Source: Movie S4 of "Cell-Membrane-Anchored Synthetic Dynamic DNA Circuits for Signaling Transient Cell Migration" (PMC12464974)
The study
The authors attach a synthetic DNA circuit to living MCF-7 cells (human breast cancer line). Its four components carry an aptamer that binds the Met receptor on the cell membrane. A fuel strand, T1′, is designed to rearrange the components into paired strands that hold Met receptors close together; a nicking enzyme, Nt.BbvCI, is designed to cut the fuel and return the circuit to its resting state. The authors test what this does to the cells.

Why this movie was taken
It is one of four movies used to track single cells. Tracks were compared in successive 2 h intervals before and after adding fuel. The text does not say which interval, treatment or fuel cycle this movie covers. The frames are a single grey panel that looks like transmitted light, 80 frames, with no visible fluorescence, labels, clock or scale bar; frame interval and scale are unknown.

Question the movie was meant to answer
How much do individual cells move during the recording, and does their movement or shape change over time?

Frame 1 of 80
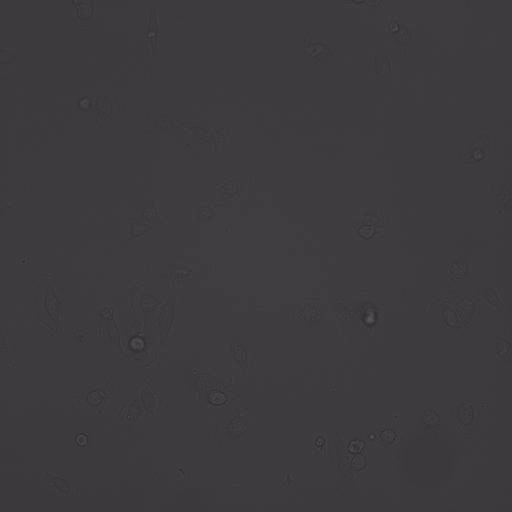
These are living MCF-7 breast cancer cells crawling, or at least able to crawl, on a surface, and Met is one receptor that can switch on that behaviour. Normally HGF draws Met receptors together so their kinase domains phosphorylate each other. In other epithelial cells, the resulting signalling drives Rac-dependent protrusion, adhesion turnover and scattering. Here the DNA circuit is designed to replace HGF: fuel T1′ should pair the aptamer-bound receptors, and Nt.BbvCI should cut the fuel and let them separate. Neither Met nor DNA is visible, so movement and shape are the only readouts, and the fuel state in this movie is unknown.

At the start the cells are sparse, mostly single or in loose groups of two or three, with ample free substrate around them. Most are spread so thin that they barely refract light, which indicates attachment. Several are drawn out into spindles, suggesting a front-rear axis, though MCF-7 cells more typically form compact epithelial islands. A minority are round and refractile, so thicker and less spread; they could be poorly attached, entering mitosis or dying. Two rounded cells touch in the lower part of the field, perhaps recent daughters or simply neighbours. One frame cannot show motility; these positions are the baseline.

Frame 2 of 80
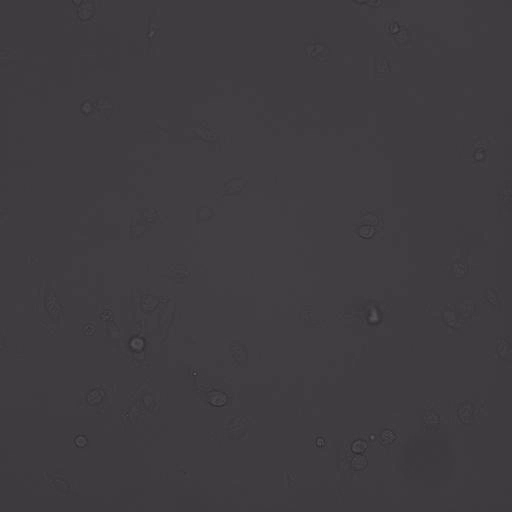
Over this one interval most MCF-7 cells stay anchored, but one rounded cell already travels. The small round cell beside a flat neighbour at upper left shifts by about half its own diameter, while cells elsewhere keep their spacing, so this is the cell's own displacement. A round cell has little substrate contact to release, so it can be carried by cortical contraction, a neighbour's pull or passive drift more easily than a spread cell can crawl. Spindle-shaped and flat cells show no clear advance of a leading edge or retraction of a tail; one interval may be too short for that, whatever the state of Met.

The bright, refractile cell right of centre changes from an elongated to a roughly triangular profile and shifts by a fraction of its width, probably through cortical contraction or rocking on a small adhesive contact. A small round cell beside the left-hand cluster is also clearer and may have shifted, but its earlier outline is too faint to be sure. The touching lower pair stays together, so it is still unclear whether they are daughters.

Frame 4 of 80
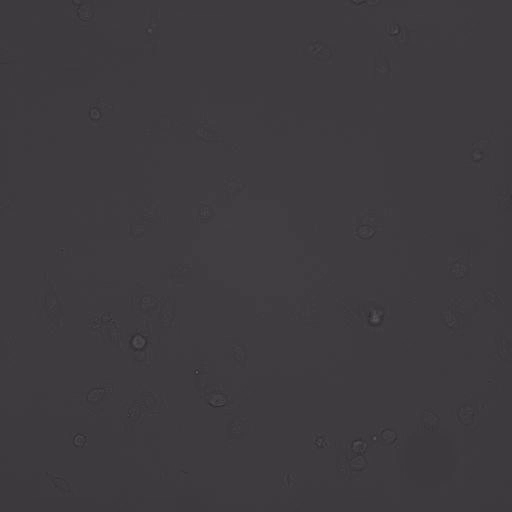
Small, rounded cells are now the mobile ones, while most spread MCF-7 cells still hold their ground. The round cell beside a flat neighbour at upper left moves in the same direction over two successive intervals, covering close to its own diameter and ending below that neighbour. The small round cell by the left-hand cluster also moves toward the adjacent cell, which strengthens the earlier suspicion that it was shifting. Weak adhesion probably lets such cells move easily, by protrusion, cortical contraction, a neighbour's pull or passive drift. Since the two do not move in the same direction, a simple stage shift is unlikely.

The bright refractile cell stays in place but goes from tapered to lobed, and a small cell left of the touching lower pair becomes knobbly. Both could be blebbing, where cortical tension pushes out membrane, as happens in poorly spread, dividing or dying cells. Neither behaviour by itself indicates Met activation.

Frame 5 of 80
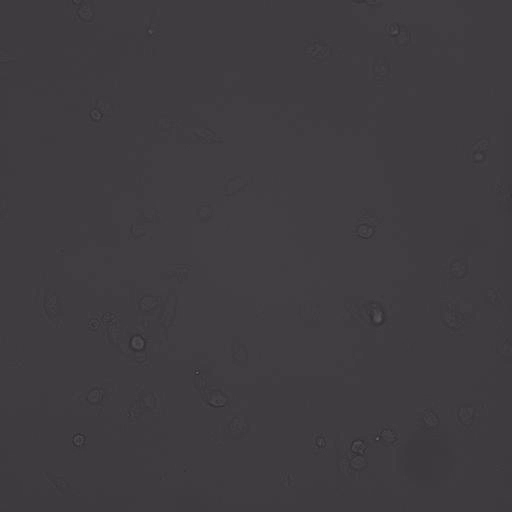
The MCF-7 cells largely hold position over this interval, so the attached population still shows no clear crawling. The faint flat cells near the centre, including the oval one and its rounder neighbour, keep their spacing; their outlines are cleaner, but compression varies enough between frames that this cannot be read as spreading. The round cell at upper left, which had been moving, nearly stops below its flat neighbour. That pause fits a weakly attached cell whose movement is intermittent, perhaps because it has gained a hold on the substrate or its neighbour, though one interval cannot show which.

The bright refractile cell remains the most changeable, going from lobed to a smoother, elongated body while staying in place. Cortical contraction or rocking on a small contact could do this. The earlier blebbing suggestion is now weaker, because its lobes and the knobbly cell's texture did not persist and may partly reflect compression. The touching lower pair neither separates nor spreads.

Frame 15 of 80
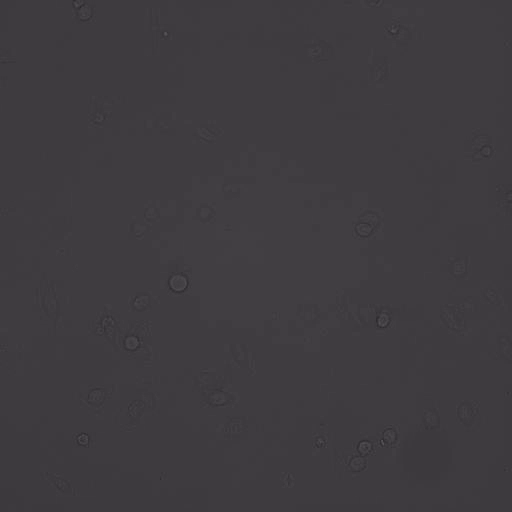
One attached MCF-7 cell rounds up, probably for mitosis. The thin spindle on the right side of the left-hand cluster stays spread to about frame 8, shortens into an oval in frame 9 and is a large, smooth, refractile sphere by frame 10, beside a faint flat cell. Because the oval stage lies where the spindle was, a floating cell landing there is unlikely. At mitotic entry, adhesions disassemble [PMC9106588] while cortical actomyosin tension and osmotic swelling drive rounding [PMC7423972]. Chromosomes are not visible, so detachment or death remains possible; two daughters would settle it.

Other movement is short-range. The small round cell by the left-hand cluster has closed the gap to its neighbour, and the round cell at far right shifts around the flat cell it touches. The upper-left round cell creeps on only slightly and stays beneath its flat neighbour. In the lower pair, the upper cell swings sideways by about half its width without breaking contact. The bright refractile cell becomes a compact oval and shifts by less than half its width. Most spread cells stay put, so there is no population-wide scattering yet.

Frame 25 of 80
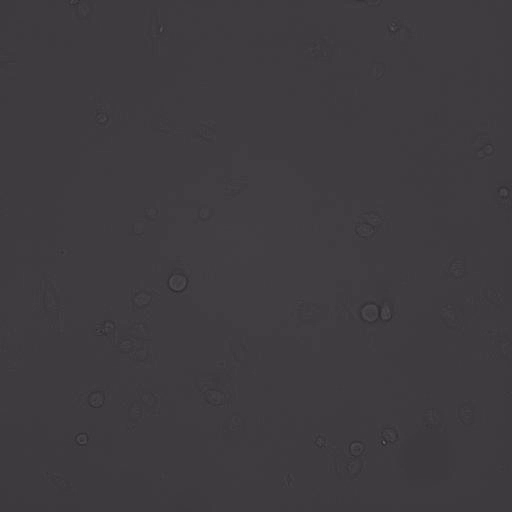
A second attached MCF-7 cell rounds up, probably for mitosis, and does so fast: the faint flat cell touching the bright refractile one is still flat at frame 16, a thick oval at frame 17 and a smooth sphere at frame 18. The oval stage appears where the flat cell had been, so rounding in place is likelier than a floating cell landing. Its small neighbour is displaced sideways and tapers, perhaps pushed through their contact. The earlier sphere is still undivided; a long pre-anaphase phase would fit, but so would detachment or death.

At the right-hand edge of the field another cell becomes round and refractile between about frames 15 and 20, either rounding there or shifting into view. The bright round cell in the left-hand cluster does the opposite: it slides toward the cluster's centre and, after about frame 22, loses its refractility and outline without dividing, so it has probably flattened against the substrate or its neighbours. In the lower pair, the upper cell swings back across its partner, still in contact. Most spread cells hold position, and none of this identifies Met's state.

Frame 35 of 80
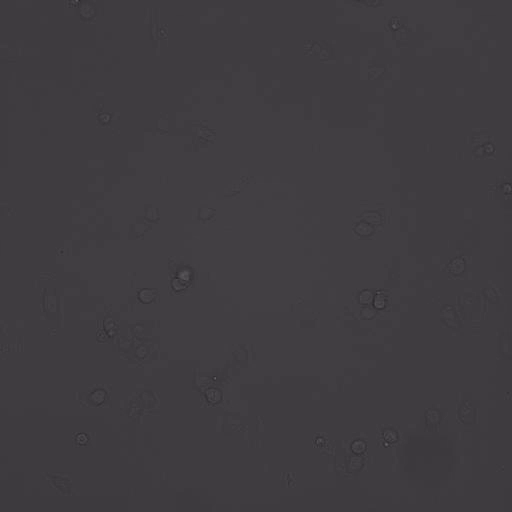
Both rounded MCF-7 cells complete division, so their rounding was mitotic. The right-hand sphere, which rounded later, is already furrowed at frame 26 and two touching daughters at frame 27. The left-hand sphere elongates at frame 27 and is a waisted dumbbell at frame 28, as expected when an actomyosin ring constricts between separating chromosome sets. It stayed round for about 17 frames against about 8 for the other, perhaps through slower spindle attachment.

The daughters then behave differently. The right pair gradually loses contrast while staying in contact, probably flattening as adhesions re-form. The left pair swings upright; its upper daughter stays bright and blurred, probably raised above the focal plane, and the lower is briefly irregular, perhaps from post-mitotic blebbing.

A third cell also starts to pull in: the oval cell beside a bright speck, low in the field, is still oval at frame 28 but shorter and sharper-edged by frame 35. This could be mitotic entry or rounding from lost adhesion, which uses similar cortical machinery [PMC10165398]. Most spread cells still hold position. Tracks of dividing cells would record displacement from cytokinesis rather than crawling.

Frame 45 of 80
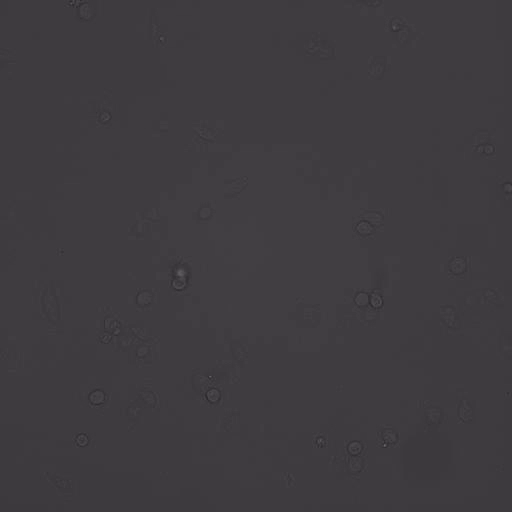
The newly divided MCF-7 cells are settling after mitosis, and sisters are doing so unequally. In the right-hand pair, the lower daughter fades into the substrate and has probably re-formed adhesions and flattened, while the upper one stays round and sharply outlined. Their refractile neighbour stays pressed against the upper daughter and tapers, so this group shifts by contact and shape change more than by crawling. In the left-hand pair, the lower daughter becomes smoother and the upper finishes swinging over it, still blurred and probably perched on its sister, which would delay its spreading.

The oval cell low in the field completes its rounding by about frame 38, at only about two-thirds of the width of the mitotic spheres, and stays compact without dividing, which favours partial loss of adhesion over mitosis. In the left-hand cluster, the lumpy cell resolves into two adjoining bodies beside the small round one, more likely an overlapped neighbour emerging than a division, since no sphere or furrow is seen. Near the centre, a faint spread cell shows an intermittent bead at one tapered end, perhaps an early process. A flat cell toward the right edge gains a rounder outline. Most other cells stay anchored.

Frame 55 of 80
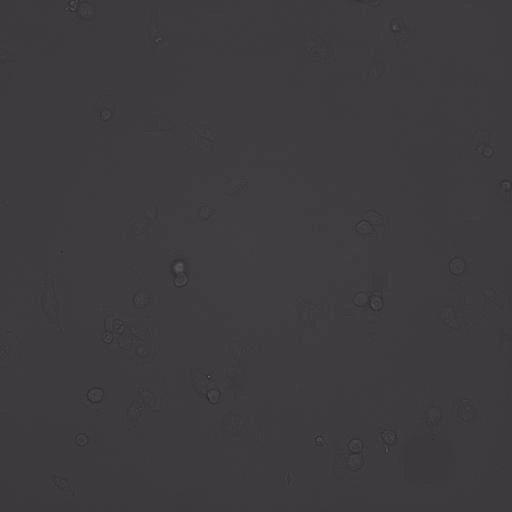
The upper daughter of the right-hand division now seems to begin re-adhering, following its sister: it holds position but starts to lose its sharp, refractile edge, as expected when integrin adhesions re-form and the cortex relaxes after mitosis. The refractile cell pressed against it goes from tapered toward compact and rounded, still in contact, so its earlier shape was reversible.

The left-hand daughters remain unspread. Their axis rocks, leaning near frame 50 and then returning, and the upper slides off its partner so that they overlap less and the waist between them becomes clearer. The upper is still blurred, which supports weak substrate contact; a remaining midbody bridge could tether them, but cannot be resolved.

The cell that rounded low in the field stays compact and undivided beside its bright speck. The flat cell toward the right edge keeps a round outline but is not a mitotic sphere. The faintest spread cells, at far left and upper right, are drawn too coarsely by the compression to judge their shape; their positions do not change. Rounding and contact shifts still exceed migration.

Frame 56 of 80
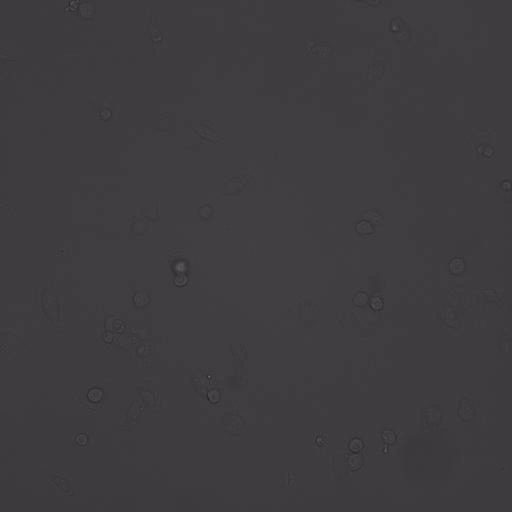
The MCF-7 cells are essentially stationary over this single interval, with adhesions holding the spread cells in place and no leading edge advancing or tail retracting. The spindle-shaped and oval flat cells near the centre look more complete, but faint outlines sharpen across the whole field at once, which points to compression rather than coordinated spreading.

The post-mitotic cells keep their states. The left-hand sisters stay end to end and unspread, the upper still brighter and blurrier and shifting by only a small fraction of its width, consistent with poor substrate contact. The right-hand sisters remain near their refractile neighbour, with no clear further flattening. Short pauses like this are compatible with any Met state.

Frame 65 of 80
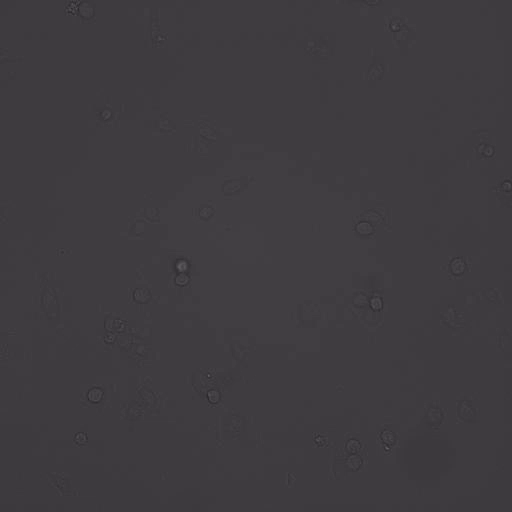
The MCF-7 population is quieter now, and the remaining change is remodelling in place. The upper daughter of the right-hand division keeps losing its edge and becomes less circular, which supports gradual re-adhesion. The refractile cell pressed against it rounds further into a compact body with a faint cap on its upper side, possibly a bleb, without breaking contact. The left-hand sisters stay end to end; the upper now has a smaller bright core and a tighter rim, so it may have come nearer the focal plane, but it has not spread. The two divisions therefore still differ greatly in how fast their daughters regain substrate contact.

The clearest displacement is small: the rounded cell above the left-hand cluster shifts away from it by roughly a quarter of its width, perhaps by weak traction or a neighbour's push. The bottom pair stays in contact and moves by no more than a small fraction of a cell. At the top left edge, a rough-surfaced cell comes further into view and looks more knobbly, possibly from blebbing or death. Neither scattering nor sustained crawling appears.

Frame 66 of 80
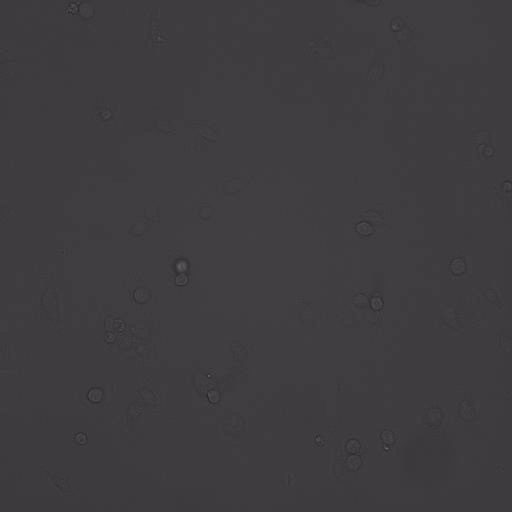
The MCF-7 cells barely change over this interval, and anchorage still dominates. The rounded cell above the left-hand cluster, which had recently shifted away from it, now stays where it was, so that displacement looks like an intermittent step rather than the start of persistent crawling. The left-hand sisters remain end to end and unspread, and the bottom pair keeps its contact. The refractile cell beside the right-hand division holds its position and its compact shape.

The flat cells near the centre become fainter without moving, but several fade together, so this reflects compression more than simultaneous flattening. The small knobbly cell left of the bottom pair looks more compact; blebs could have retracted, but its texture has fluctuated before. Such a pause cannot distinguish active from inactive Met.

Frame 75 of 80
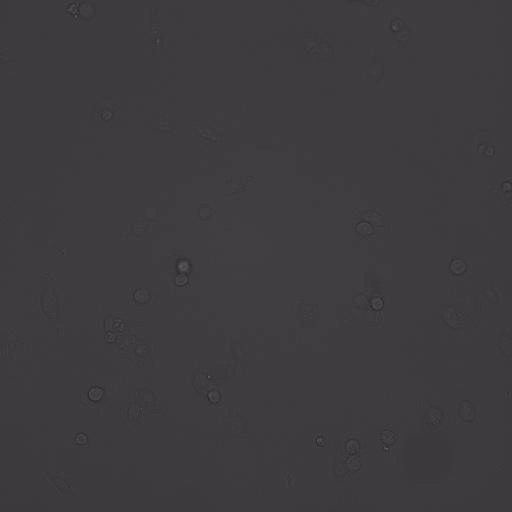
The spread MCF-7 cell near the centre now holds out a thin process while its body stays anchored. A bead-like tip, seen only intermittently before, is present in most frames from about frame 68, at the end of a taper directed away from its rounder neighbour. Actin-driven protrusion is the likely cause, though a stretched trailing edge could look similar. Without advance of the cell body, it is exploration or elongation, not crawling.

The right-hand sisters keep diverging from a mitotic shape: the upper daughter fades further into the substrate and becomes asymmetric, supporting re-adhesion. The refractile cell beside it stays compact and in contact. The left-hand upper sister keeps a bright core and a wide dark rim, little changed through this interval, so it remains rounded and poorly attached. A cell at lower left has gradually gained a sharper, more refractile rim, and the one toward the right edge remains clearly rounded; both have probably lost some adhesion or raised cortical tension, without dividing.

At the top left edge, the knobbly cell becomes angular with a small projection below, consistent with blebbing or death. Most cells hold position, with no scattering visible.

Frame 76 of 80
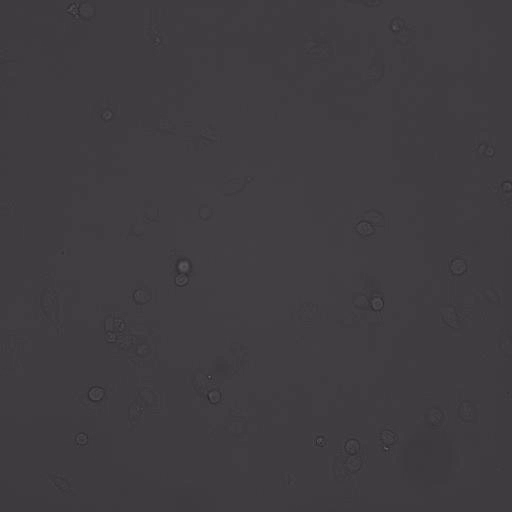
The MCF-7 cells hold their positions over this interval, so adhesion still dominates over crawling. The spread cell near the centre keeps its tapered end and bead-like tip, and its body does not advance. That supports a real, persistent process, though whether it is an actin-driven protrusion or a stretched, retracting tail remains open.

The post-mitotic cells also keep their states. The left-hand upper sister is still brighter and less sharply focused than its partner, which fits continued poor substrate contact, while the right-hand upper daughter stays flat beside its compact, refractile neighbour. The rounded cell above that group remains against its flat companion, whose edge is easier to see. Because faint outlines sharpen across the whole field together, this reflects compression rather than new spreading. The bottom pair remains in contact. A pause this short neither supports nor excludes Met activation.

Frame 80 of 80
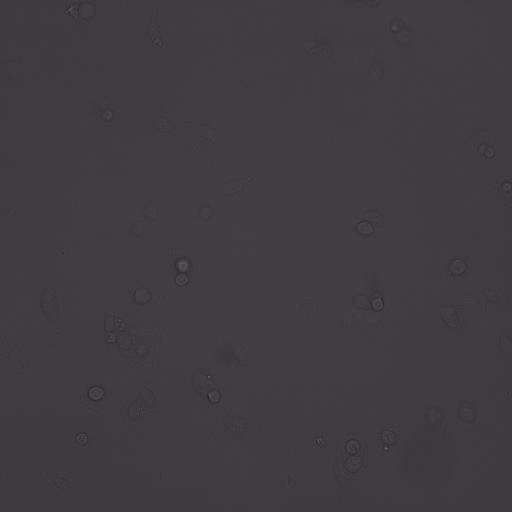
The MCF-7 cells end the movie anchored, and quieter than they began. Over these last frames the spread cell near the centre keeps its pointed tip while its body stays put, so the process looks real but is not driving crawling. The left-hand sisters remain end to end and rounded, so neither has re-spread by the end, whereas the right-hand upper daughter stays flat beside its refractile neighbour. The rounded cell against its flat companion, right of centre, does not move away.

Across the movie, the clearest events are two divisions with unequal re-spreading of the daughters, and a few cells that round up without dividing. Displacements are short, belong mostly to rounded, weakly attached cells and fall largely in the first half; no sustained crawling or scattering appears. That fits low motility here. Low Met signalling is one possible cause, and in other work MCF-7 cells carry very little surface Met [PMC6120235], but weak adhesion, a short recording or a limited response to Met would look similar.

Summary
MCF-7 cells move by coupling actin protrusion and contraction to adhesion turnover. Met can promote this when its receptors are held together, which the DNA circuit is designed to do, but neither Met nor circuit activity is visible here. In other work MCF-7 cells carry very little surface Met [PMC6120235]. The frame interval is unknown, so times are frame numbers.

Most spread cells stayed anchored throughout. Rounded, probably weakly attached cells made the clearest early shifts, above all the upper-left cell beside its flat neighbour, which travelled mainly in frames 1–5. Two attached cells rounded up, at frames 9–10 and 17–18. The later one furrowed at frame 26, the earlier one at frames 27–28.

The daughters then diverged. The right-hand pair progressively lost refractility, probably by re-adhering, with the lower sister ahead of the upper. The left-hand sisters remained unspread to frame 80; the upper one, blurred and probably raised, became more compact after about frame 56. A third cell, low in the field, rounded at frames 28–38 and stayed compact without dividing. A central spread cell showed a beaded process intermittently from about frame 39 and persistently from about 68, without advancing. No scattering or sustained crawling appeared.

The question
The movie answers this partly. Most cells barely translocate: the isolated round cell at lower left and a small flat cell near the centre keep nearly the same positions in frames 1 and 80. The upper-left rounded cell travels roughly two of its diameters, mostly by frame 5, then moves little. Movement declines: among 25 tracked features, median displacement per 20 frames is about 3 pixels in each of the first two quarters (roughly a sixth of a mitotic cell's diameter), then about 1.4 and 1.0, the last being no more than tracking error. Slow movement late on could therefore be missed. Another movie from the study, also 80 frames long, shows a milder decline, so this need not be specific to this recording's treatment. Shape changes more than position, through mitotic rounding and cytokinesis (9–28), re-spreading (30–80), rounding without division and reversible contraction in the refractile cell. Without scale, interval, fuel state or a matched control, nothing can be attributed to Met.

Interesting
First, sisters regain substrate contact unequally, and the left-hand daughters remain unspread for about 50 frames. The upper may have inherited few adhesions, or its sister may block access; failing health is also possible. The difference is clear, the cause is not. Imaging paxillin, actin and a midbody marker through several divisions, with a viability dye, would test this.

Second, the left-hand cell stayed round for about 17 frames before dividing, the right-hand one for about 8. Its mitosis may have been prolonged by slow spindle attachment, or it may have rounded earlier in mitosis. The timing difference is real, but two cells are anecdotal. A histone reporter with known frame timing would separate these, and fuel-free controls would show whether the circuit matters.

Third, some cells round up without visibly dividing: the one low in the field abruptly (28–38), and one at lower left and one toward the right edge gradually (from about 20 and 40). Their rims sharpen more than the field as a whole, so this is probably real. Interphase cells can round when they partly lose adhesion [PMC10165398]; raised cortical tension or poor health could also contribute. Interference reflection and myosin imaging, with viability dye, would test it.

